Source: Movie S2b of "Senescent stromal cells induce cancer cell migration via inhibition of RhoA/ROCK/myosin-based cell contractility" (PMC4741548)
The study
The authors expose T47D human breast cancer cells in culture to conditioned medium from senescent human fibroblasts (Sen CM), which contains the factors these cells secrete, and examine cell shape, movement, the cytoskeleton and contractile forces.

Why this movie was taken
It is part of the description of microtubule dynamics in cells given Sen CM. A T47D cell was transfected with EB1-EGFP (green) and kept in Sen CM for 24 h before imaging. EB1 binds the growing plus ends of microtubules, so moving green spots ("comets") report microtubule assembly; diffuse green is also present in the cell. Single panel, live confocal imaging with a 60x oil objective, 1 frame per second; the printed clock (min:s) runs from 00:00 to 02:55. No scale bar is shown.

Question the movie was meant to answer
Where in the cell do EB1 comets appear, and do they have any preferred direction of travel?

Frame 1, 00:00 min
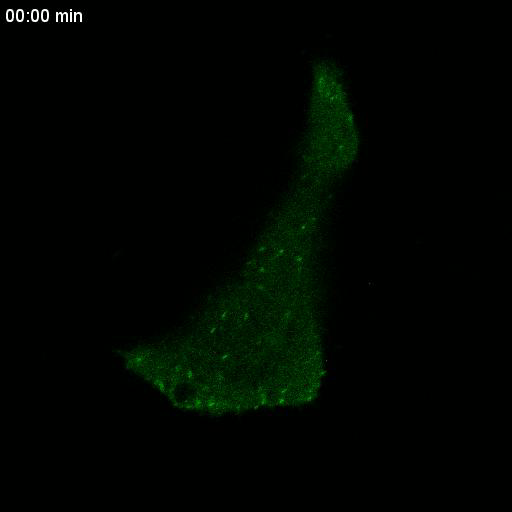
This T47D breast cancer cell has spent 24 h in medium from senescent fibroblasts and is now strongly elongated, with a broad, fan-like end and a long arm tapering to a narrow tip. Microtubules span such cells as polar polymers. EB1 recognises the GTP-like tubulin cap at a growing plus end, exchanging rapidly there, so each comet marks a microtubule assembling now and disappears when growth pauses or switches to shrinkage. Paused, shrinking and stable microtubules go unseen, and the diffuse signal is mostly unbound EB1-EGFP.

Assembly is already under way in both ends of the cell. Short comets are scattered through the body and the base of the arm, several lie along or close to the margin of the broad end, and a few sit in the narrow tip. Many plus ends have therefore probably reached the cortex of the broad edge, though a thin, flat margin lying in the focal plane could also make comets easier to see there. Several streaks in the body lie roughly along the line joining arm and broad end, suggesting that microtubules align with the cell's long axis. A still frame cannot tell which way they grow; the movie will test whether plus ends favour the broad end, the tip or neither. The dark round spot near the broad margin excludes EB1 and is probably a vacuole.

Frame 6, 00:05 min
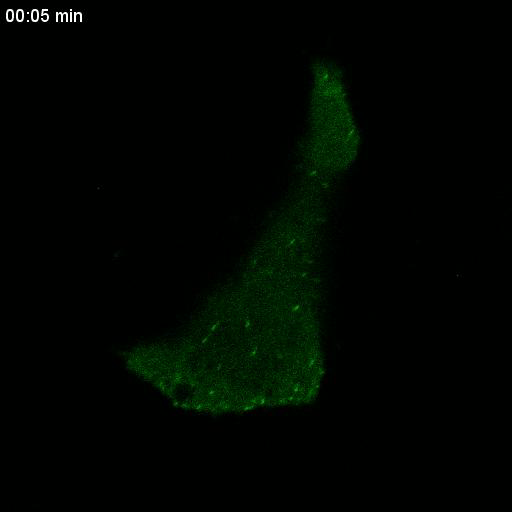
Microtubules are growing outward in both directions along the cell's long axis, so over these 5 seconds plus ends show no single preferred direction. In the body, two comets travel one behind the other along nearly the same line toward the broad end, so the two microtubules have the same polarity and may share a bundle. Others head toward the broad margin from mid-body and along one side. Near the base of the arm, at least two comets move the opposite way, toward the narrow tip, and another inside the tip region grows obliquely toward its side edge and end.

This divergence suggests that many minus ends lie in the body, probably at a centrosome or Golgi, though neither is labelled. A comet approaching the vacuole fades, and several at the broad margin and in the tip are lost or replaced, consistent with growth stopping near the cortex, although leaving the focal plane would look the same.

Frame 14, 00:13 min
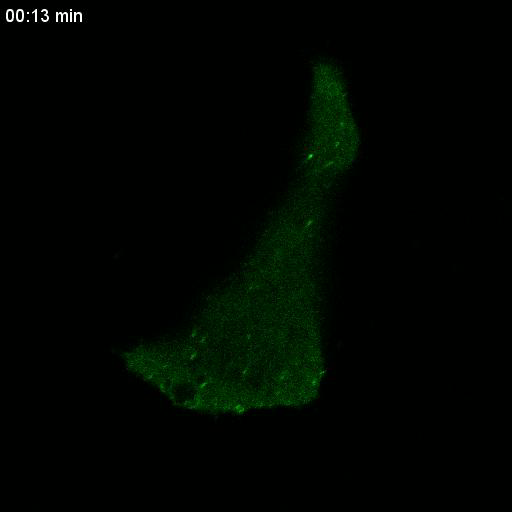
Microtubule plus ends keep growing outward toward both ends of the cell, while the outline barely changes, so assembly in these seconds turns over the array without advancing an edge. The paired comets strengthen the case for a shared track: the follower now lies about where the leader was at 5 s, and they keep similar spacing, as expected if one microtubule grows along another. Other body comets fan out toward the broad margin, one covering noticeably less distance than its neighbours.

In the opposite direction, one plus end advances steadily up the arm and two enter the base of the tip region on diverging paths. Other comets vanish in mid-body, probably by catastrophe, pausing or leaving focus.

At the broad margin, some EB1 spots barely move for several seconds, notably at one corner. Microtubules may be growing slowly against the cortex there, or successive plus ends may be arriving at the same site.

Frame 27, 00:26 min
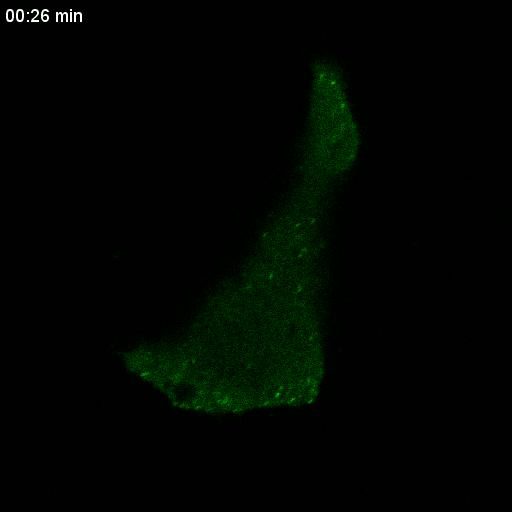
Microtubule growth remains divergent, and individual plus ends can now be followed over longer stretches. One comet travels from mid-body to near the broad margin by about 22 s, while another passes beside the vacuole, so the vacuole does not block every path. In the opposite direction, the bright comet at the base of the tip region advances smoothly toward the narrow end through at least 22 s, showing several seconds of uninterrupted assembly.

Growth across the long axis appears too. From 18 to 26 s a faint plus end grows inward from the concave edge toward the arm base, covering about twice the distance per second of typical broadward comets.

By 26 s, about half a dozen comets occupy the arm base and its surroundings, more than at 13 s. Two that can be traced over the last seconds move broadward, while one beside the straight side moves tipward. This could be a burst of nucleation or rescue of older microtubules, although a small focus change could also reveal them. Few comets remain in mid-body, while many crowd the broad margin and its corner. Growth probably persists until plus ends meet the cortex, yet neither end visibly extends, so comet enrichment there does not by itself mean protrusion.

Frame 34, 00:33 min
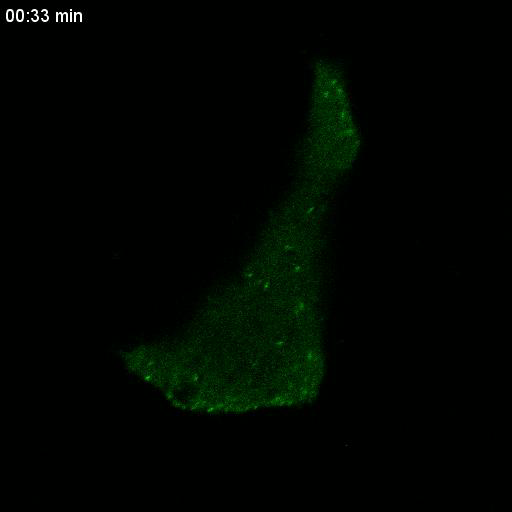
Microtubules are growing away from the base of the arm in several directions, so this region now looks like the point where the array diverges. Two plus ends side by side keep advancing up the arm, one fading by 33 s, while at least three others nearby grow back toward the broad end at clearly different rates. A further comet turns toward the concave side of the cell.

A centrosome or Golgi-based nucleating site near the arm base would explain the pattern, as would overlapping microtubules of mixed polarity; EB1 alone cannot show where minus ends lie.

Another plus end grows along the straight side toward the broad margin. One new mid-body comet barely moves for two seconds, perhaps a slow or tilted microtubule. EB1 still lines the broad margin, although the corner cluster thins, and the outline stays put.

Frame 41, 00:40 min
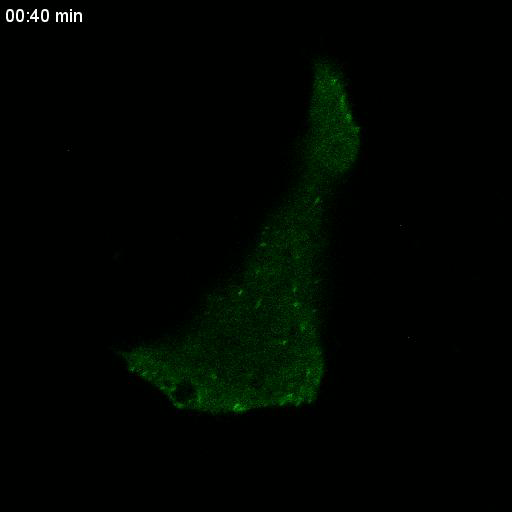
Microtubules in this cell grow at clearly different rates and along different headings at the same time, so neither assembly speed nor direction is uniform. Three plus ends in the body advance steadily toward the broad end along roughly parallel paths. The plus end that had turned toward the concave side crosses the arm base almost perpendicular to the long axis and slows near that edge, so the array is not strictly aligned with the cell's length.

The arm comet still heads tipward, at perhaps half the speed of the body comets, and another climbs the convex margin of the tip, as if guided by the cortex. The slow mid-body comet hardly shifts over all seven seconds. Because EB1 usually leaves a paused end, this is probably slow or tilted growth, although an EB1 aggregate is possible. A second near-stationary spot appears in the path of one body comet.

At the broad margin, EB1 enrichment moves from near one corner to mid-edge without visible protrusion, suggesting turnover of contacts there.

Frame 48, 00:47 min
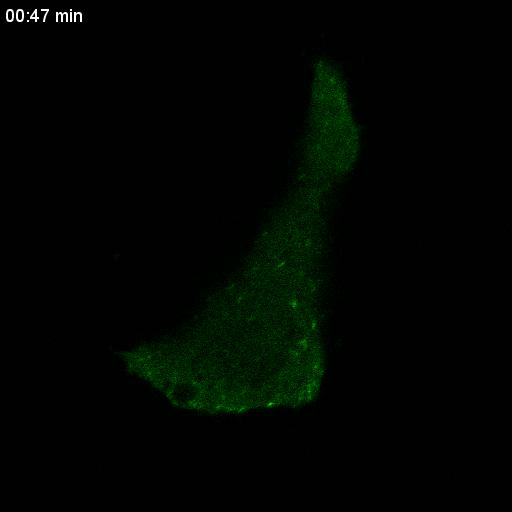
Microtubule growth slows along the straight side of the cell, while the array elsewhere stays mixed in direction. One plus end in the body advances steadily toward the broad end until about 45 s, then nearly stops where an earlier spot sat at 40 s. A shared obstacle, a crossing microtubule or tilt out of the focal plane could explain the repeat. Beside it, a comet nearing the straight edge also decelerates.

The mid-body spot that hardly moved through 39 s now starts to grow, running crosswise toward a short cluster near the straight side by 47 s. It was therefore probably a very slow or briefly held plus end rather than an EB1 aggregate, and its track probably intersects others near this side.

Growth also runs the other way: from about 41 s a faint comet creeps obliquely back toward the arm. The tipward arm comet weakens at the base of the tip, and those along the tip's convex margin fade, consistent with growth ending there. Fewer comets remain mid-body, although a focus change could contribute.

At the broad margin, the mid-edge EB1 patch gives way to smaller spots while the outline holds, supporting rapid turnover of plus ends without protrusion.

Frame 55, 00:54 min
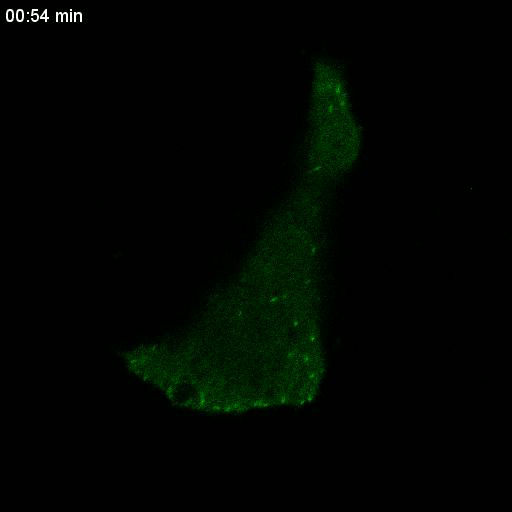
Several microtubules in the body have resumed or continued growth toward the broad end, so the stalling at 47 s was temporary. The plus end that had nearly stopped barely moves until 48 s, then advances steadily. The comet near the straight edge and the brighter cluster beside it also move broadward, the cluster resolving into a single comet. A fourth plus end on the concave side advances roughly parallel to them, so pauses near the straight side probably reflect a passable obstacle or brief slow growth.

The array still contains other polarities. The oblique comet creeps toward the arm until about 50 s, then is lost, while a new plus end crosses the body toward the concave side. Another grows obliquely across the neck into the tip region.

Bright comets reappear in the tip: one inches tipward, while two along its convex side hardly shift. This rebound argues against bleaching as the main cause of the earlier thinning, though refocusing could contribute. EB1 spots still line the broad margin, which does not advance.

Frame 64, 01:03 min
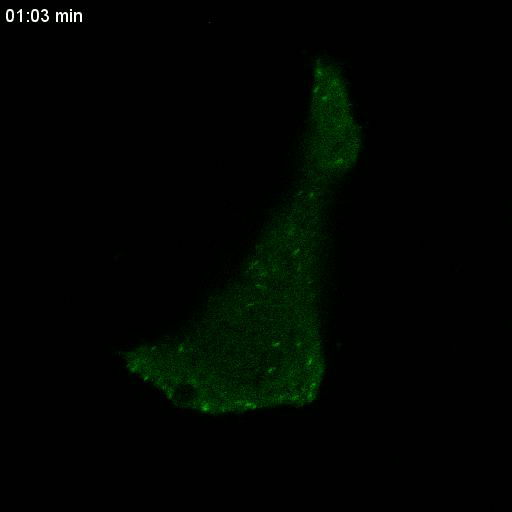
Microtubules keep growing across the cell's long axis as well as along it, so the array fans out rather than forming one aligned bundle. In mid-body, two neighbouring plus ends grow toward the concave side on separating paths. A third advances broadward, while a fourth veers obliquely away from the straight side toward the broad end. Along the straight side, at least three comets grow broadward one behind another, while a single comet further up climbs tipward until about 58 s. Opposite polarities therefore share that side, but broadward growth dominates its lower part.

The plus end seen entering the tip region at 54 s crosses its base steadily toward the convex margin. Comets near the end of the tip now lie mostly on the concave side, consistent with turnover.

From about 58 s, the arm base and its concave side regain several comets. Renewed nucleation or rescue could explain this, as could a focus change; most of their headings are unclear.

From 60 s a new plus end grows from the concave edge near the broad end toward the margin beside the vacuole, while two EB1 spots inch into the pointed corner. EB1 spots along the broad margin redistribute, but the edge does not advance.

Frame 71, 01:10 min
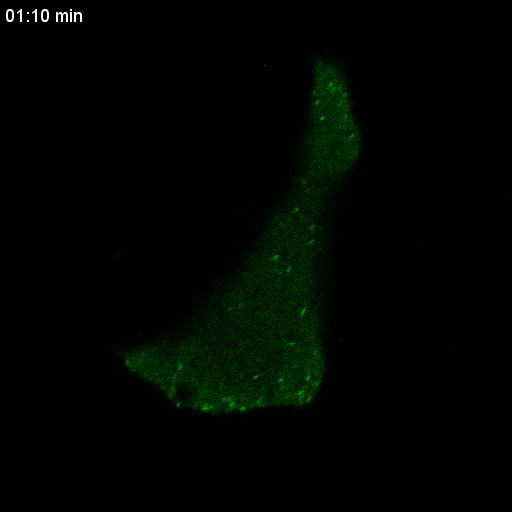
Microtubules now grow both into and away from the concave side of the cell, so crosswise assembly has no single polarity. Two plus ends continue toward the concave edge and become hard to follow by about 68 s, while a brighter one nearer the arm grows steadily inward, toward the straight side and slightly tipward. This inward comet starts at the arm base, where growth has diverged before, so it fits a source of minus ends there on the concave side.

Nearer the broad end, one plus end crosses almost straight toward the straight side while its neighbour grows away from that side, so their paths diverge. Neither points directly away from the arm base; microtubules must bend, or some must start elsewhere. Another comet keeps advancing from the concave edge toward the vacuole's flank. At the arm base, a plus end creeps tipward toward the straight side, and from about 66 s another below it grows broadward along that side.

In the tip, the plus end crossing the base continues to the convex margin, and several spots reappear by 69 s. EB1 spots at the broad margin keep redistributing and thin at the pointed corner, without protrusion.

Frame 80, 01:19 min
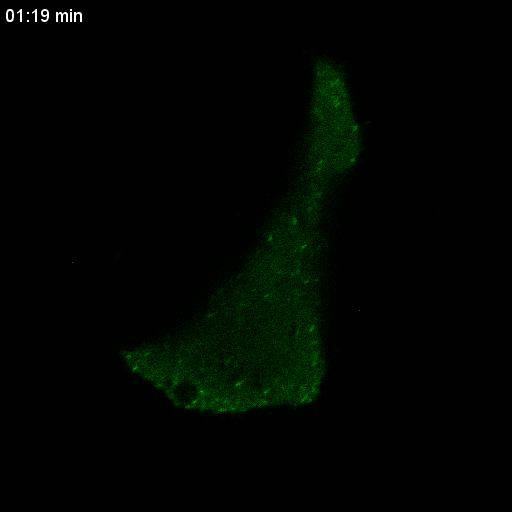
Microtubule plus ends keep growing to every side of the body, and several can be followed for the full nine seconds, so assembly is persistent even though its direction is mixed. The plus end that was growing inward from the concave side crosses the body toward the straight side, slightly tipward. Another, lower down, grows the opposite way and stays traceable until it nears the concave edge. A third runs almost perpendicular to the long axis until it nears the straight side.

Near the broad end, one comet creeps obliquely toward the vacuole, covering little more than half the distance of the inward-growing one. Such differences may reflect local tubulin or regulator activity, contact with other structures, or tilt out of the focal plane.

Along the concave side of the arm base a plus end grows broadward, while another enters the tip region through the neck, so the arm base still feeds growth both ways. EB1 spots return to the pointed corner after thinning at 70 s, without clear protrusion, again pointing to plus-end turnover.

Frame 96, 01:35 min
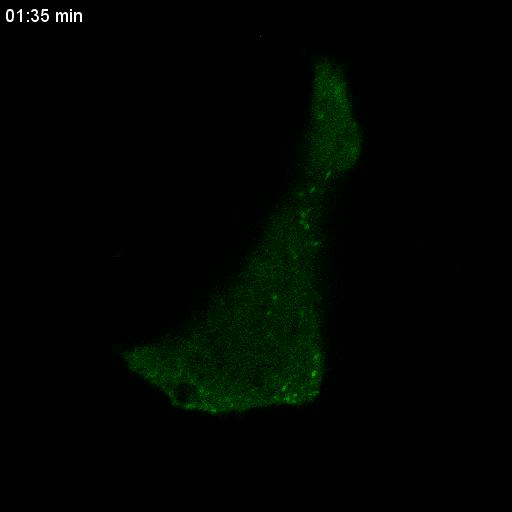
Microtubule assembly stays mixed near the arm base but runs mainly broadward in the lower body, while EB1 hot spots shift from the tip and pointed corner to the neck and the corner on the straight side. Several plus ends in the broad half advance obliquely toward the margin. A persistent one, already under way from the previous interval, grows across the body toward the concave side until about 93 s, and another creeps broadward along that side. Two near the arm base grow the opposite way, toward the straight side; one slows as it nears that edge, consistent with cortical contact.

In the neck, one plus end moves tipward and a second advances into the tip base from 92 s. Below them, a curved EB1 row appears by 90 s and shifts broadward, then persists as a small hook, perhaps several crowded plus ends or a bent microtubule. Growth through the neck is therefore probably not all tipward.

By 95 s, EB1 spots gather at the straight-side corner, joined by a comet growing broadward, while discrete comets thin at the pointed corner and in the tip. Local growth and catastrophe, or slight defocus, could explain the shift. Neither end clearly protrudes.

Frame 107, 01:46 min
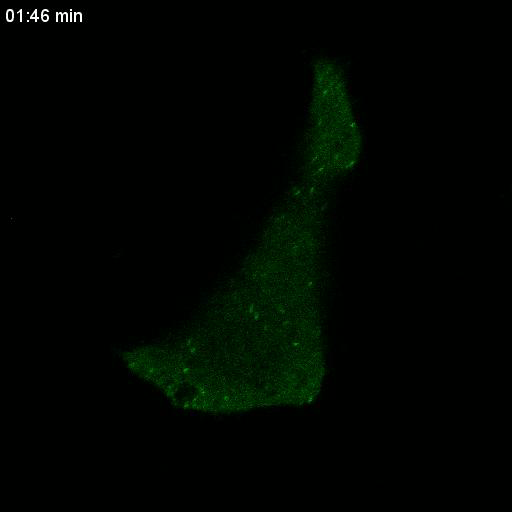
Microtubule assembly leaves the straight-side corner and builds up again in the body, in the tip base and around the vacuole, showing that these cortical hot spots last only seconds. EB1 comets crowd that corner until about 100 s, then dwindle to a spot or two by 106 s, as expected if plus ends undergo catastrophe or pause at the cortex. The middle of the broad margin thins more slowly, to about a third of its EB1 signal at 50 s; its edge is also less sharp, so defocus could contribute. Just above the corner, one plus end creeps tipward along the straight edge from 95 s to about 104 s, so even there growth is not all broadward.

The curved EB1 row in the neck spreads into a chain of separate spots by 97–100 s, then thins. The spots come apart because plus ends take different headings: one grows broadward into the arm base, another tipward, and others crosswise. This favours crowded plus ends over one bent microtubule, and shows that the neck holds both polarities. Above it, several plus ends grow into the tip base, one reaching the convex margin.

In mid-body, a plus end grows steadily broadward from 100 s and has a close neighbour by 106 s. Another grows crosswise toward the straight side along the line a plus end followed at 63–79 s, perhaps on the same track. New comets also appear between the concave edge and the vacuole. The outline holds, so this remains turnover without protrusion.

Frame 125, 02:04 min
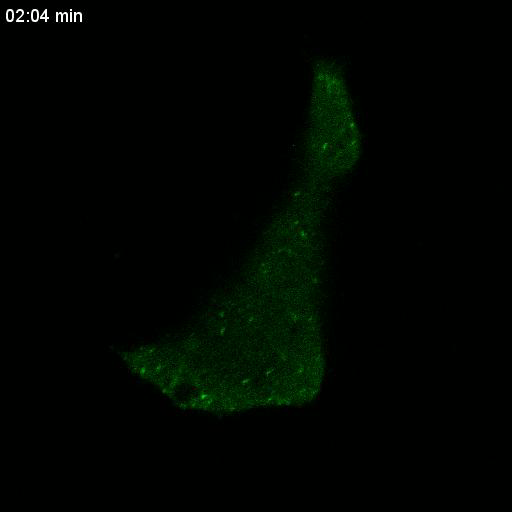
Microtubules grow broadward through the body and tipward through the tip region, so the array splits at the arm base rather than keeping one polarity for the whole cell. One of the paired mid-body plus ends continues broadward until about 123 s, drifting toward the straight side, while others advance more slowly in the concave half.

In the tip region, at least five plus ends can be followed over this interval, and all grow tipward. Two cross its base toward the convex margin, one of them all the way, and another passes up from the neck to mid-tip over 18 seconds. Their minus ends therefore probably lie on the body side. EB1 builds up near the tip's end from about 113 to 122 s, then becomes more diffuse, consistent with plus ends arriving and stopping, or with slight defocus.

From about 115 s, a plus end grows obliquely from near the straight side toward the vacuole and broad margin. By 121 s it trails another on almost the same line, and both keep advancing to 124 s. This second tandem pair suggests that microtubules again share a track.

At the arm base, one plus end moves tipward from about 116 s while a neighbour probably creeps broadward. EB1 at the middle of the broad margin is at its sparsest around 110–115 s and only partly returns. Neither end protrudes.

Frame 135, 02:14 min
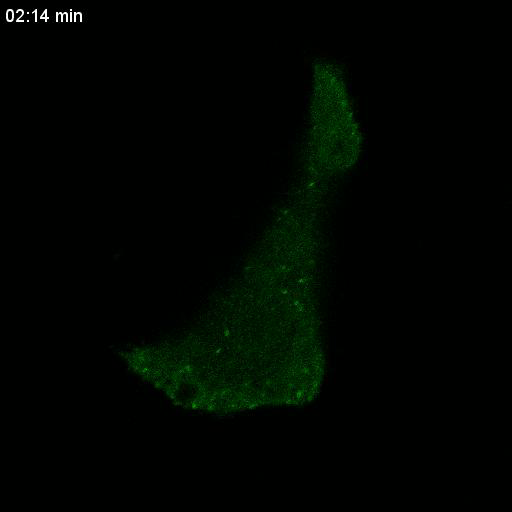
Microtubules diverge from a small area on the concave side of the arm base. Several plus ends sit close together there at about 126 s; one then creeps toward the concave edge while two grow toward the straight side. The more broadward of these keeps going, but the other barely moves after 131 s. A shared nucleating site would explain this, though microtubules crossing or entering focus there would too.

The tandem pair near the broad margin supports a shared track: both comets keep advancing with a gap between them, the leader nearing the margin beyond the vacuole's flank, and by 134 s the dimmer follower is about where the leader was at 124 s. Two plus ends in the concave half also grow broadward in tandem.

Other polarities persist. One plus end advances steadily tipward into the neck, another grows obliquely to the concave edge and slows, as expected on cortical contact, and a third grows inward and slightly tipward from the straight side.

EB1 beside the vacuole dwindles and spots reappear at the straight-side corner, without protrusion.

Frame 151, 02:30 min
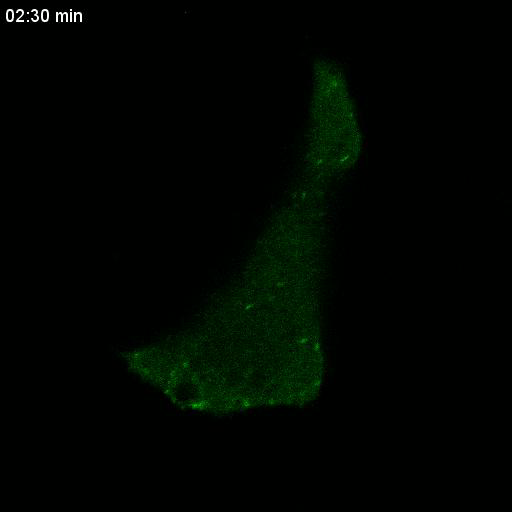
Microtubules continue to assemble in opposed and crosswise directions, and one of the longest tracks shows uninterrupted growth through the narrow neck. The plus end in the neck at 134 s, already growing there at 124 s, advances steadily into the tip region and obliquely across its base to near the convex margin by 150 s. The constriction does not stop growth.

The two plus ends I described as a tandem pair in the concave half separate: the leader heads for the vacuole's flank while the follower veers slightly toward the straight side, which weakens the shared-track reading there. A third near the concave edge also grows broadward.

Crosswise polarity persists in the body. One plus end creeps toward the concave edge from 139 to 150 s, as does another closer to the arm base from 142 s, while a neighbour of the latter grows toward the straight side. Nearer the broad end, another grows toward that side from 144 s along the crosswise line already used at about 63–79 s and 102–115 s. A third pass in the same direction makes a lasting track, or a repeated local start site, likely there.

EB1 thins at the straight-side corner after 139 s and is bright at the broad margin beside the vacuole by 150 s, again without protrusion.

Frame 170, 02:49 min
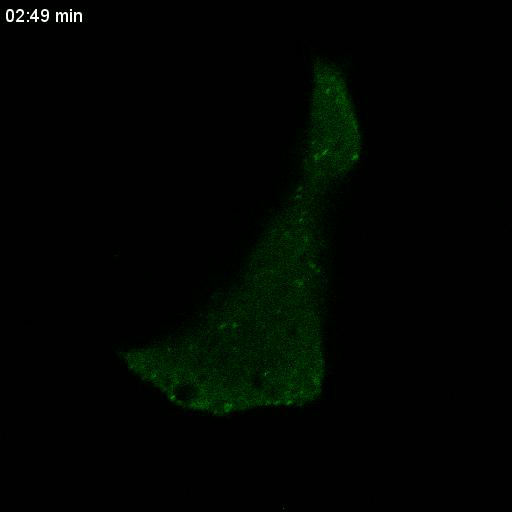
Microtubule plus ends enter the tip region one after another, while the neck itself carries growth both ways. From 153 s EB1 comets gather in and below the neck. By 163–169 s several form a loose file into the tip base, and those I can follow there move tipward, so most of their minus ends probably lie on the body side. Yet one bright plus end grows steadily the opposite way, from the neck down into the arm base between about 152 and 169 s, and another crosses below the neck toward the straight side. At least one minus end therefore probably lies in or above the neck.

From about 160 s a plus end crosses the tip base to the convex margin, close to the earlier comet's route. A shared track is possible.

Growth in the lower body is mainly broadward. One plus end moves along the straight edge until about 160 s, another creeps obliquely broadward near the concave side from 160 s, and a third moves away from the straight side near the broad margin. The arm base regains comets, some heading toward the straight side.

EB1 beside the vacuole thins and partly returns without protrusion. Overall, plus ends grow throughout the cell and visit its cortex, with no single direction but mostly outward from the arm base toward the two ends.

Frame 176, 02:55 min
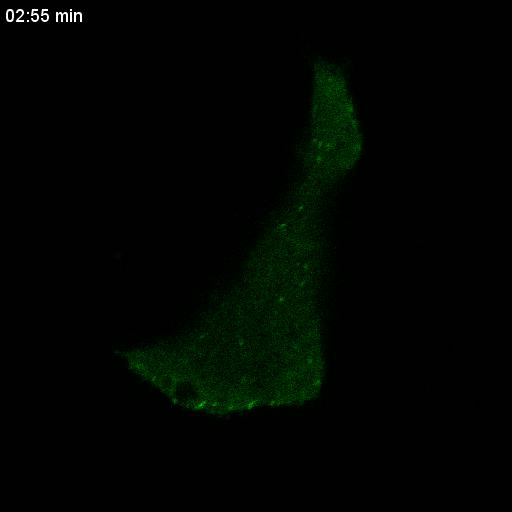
Microtubules keep growing outward in the tip region and body to the end of the movie, with several headings at the arm base. A plus end in the neck moves tipward until about 173 s. The pair in the tip base advances farther in, and another comet follows behind it from about 172 s, again placing most of their minus ends on the body side.

In the body, two neighbouring plus ends separate: one grows broadward, faster than most comets in this cell, and the other more slowly and obliquely toward the concave edge and pointed corner. From about 172 s a further plus end starts toward the straight side on the crosswise line used before. Nearer the arm, a bright spot barely shifts from 173 to 175 s, as does one at the arm base's concave edge. Slow or tilted growth is likely, with cortical contact possible for the second.

EB1 spots spread along the broad margin by 172 s, then resolve into fewer bright patches. One comet slides obliquely into the margin, directly supporting plus-end arrival there. Neither end protrudes. For this cell in Sen CM, comets occur throughout and visit the cortex; they share no cell-wide direction, but the tip region grows mostly tipward and the body mostly broadward.

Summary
This elongated T47D cell, after 24 h in Sen CM, continually rebuilds its microtubules while its shape stays almost fixed: both ends shift by less than about 1% of cell length. EB1 marks plus ends only while they grow, so each comet is one assembly event and its loss means a pause, catastrophe or departure from the focal plane. Plus ends grow mainly outward from the arm base, broadward through the body and tipward through the tip region, throughout the movie. Crosswise growth appears from 18 s and is a persistent minority, commonest at the arm base. It includes growth from the concave edge inward, so a purely radial array is unlikely. Some plus ends slowed or stalled and then resumed (31–47 s, 47–54 s). Others grew without interruption, including one through the neck into the tip (about 122–154 s). The neck carried both polarities: plus ends moved tipward through it repeatedly, but broadward at about 90–104 s and 152–169 s. EB1 clusters at the corners of the broad end rose and fell within seconds, while the middle of the margin thinned over about a minute (lowest at 110–115 s) and then partly recovered.

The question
The movie answers the first half clearly. EB1 comets appear throughout the imaged plane: in the body, arm base, neck and tip, and repeatedly along the broad margin. On direction, there is no single cell-wide heading, but there is a strong regional one. Of 178 comets followed away from the rim, those in the tip region and upper neck went tipward in 37 of 42 cases, and those in the body went broadward in 71 of 89 (8 tipward, 10 crosswise). The neck and arm base between were mixed (13 tipward, 15 broadward, 19 crosswise). About three-quarters of all headings point away from the arm base and 8% toward it. In elongated 3T3 fibroblasts, most growing microtubules also align with the long axis (PMC6698575). Outward growth is not special to the elongated shape: in the round Sen CM cell of the same series, radial growth was also almost all outward (189 against 7), though many comets there ran around the cell. Individual cells in one focal plane, with no control-medium cell, cannot show what Sen CM changed.

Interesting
1. Plus ends diverge from the arm base, toward its concave side; three left one small spot there at about 126–134 s. A centrosome or Golgi nucleation site could explain this, but so could crossing microtubules. Confidence is high for the divergence and low for the cause. Labelling γ-tubulin and Golgi alongside EB1, then following regrowth after nocodazole washout, would test it.

2. EB1 hot spots at the corners of the broad end form and disperse within seconds while the edge holds (95–106 s). The cortex may briefly capture plus ends or trigger catastrophe. Confidence is high for turnover without visible protrusion, low for mechanism; for the slower thinning at mid-margin (about 50–115 s), defocus remains possible. TIRF imaging with tubulin and adhesion markers, plus CLASP or APC depletion, would test it.

3. Some routes are used again and again. One crosswise line in the lower body carried plus ends toward the straight side at about 31–47, 62–83, 102–115, 144–151 and 172–175 s, and several comets crossed the tip base by similar paths. Growth along a lasting microtubule or a repeated local start site would explain this. Confidence is moderate for the crosswise line and low elsewhere, since across the cell shared routes were only modestly more frequent than chance and one tandem pair separated by 150 s. Imaging EB1 with labelled tubulin at super-resolution, and depleting a crosslinker such as PRC1 or a spectraplakin, would test it.

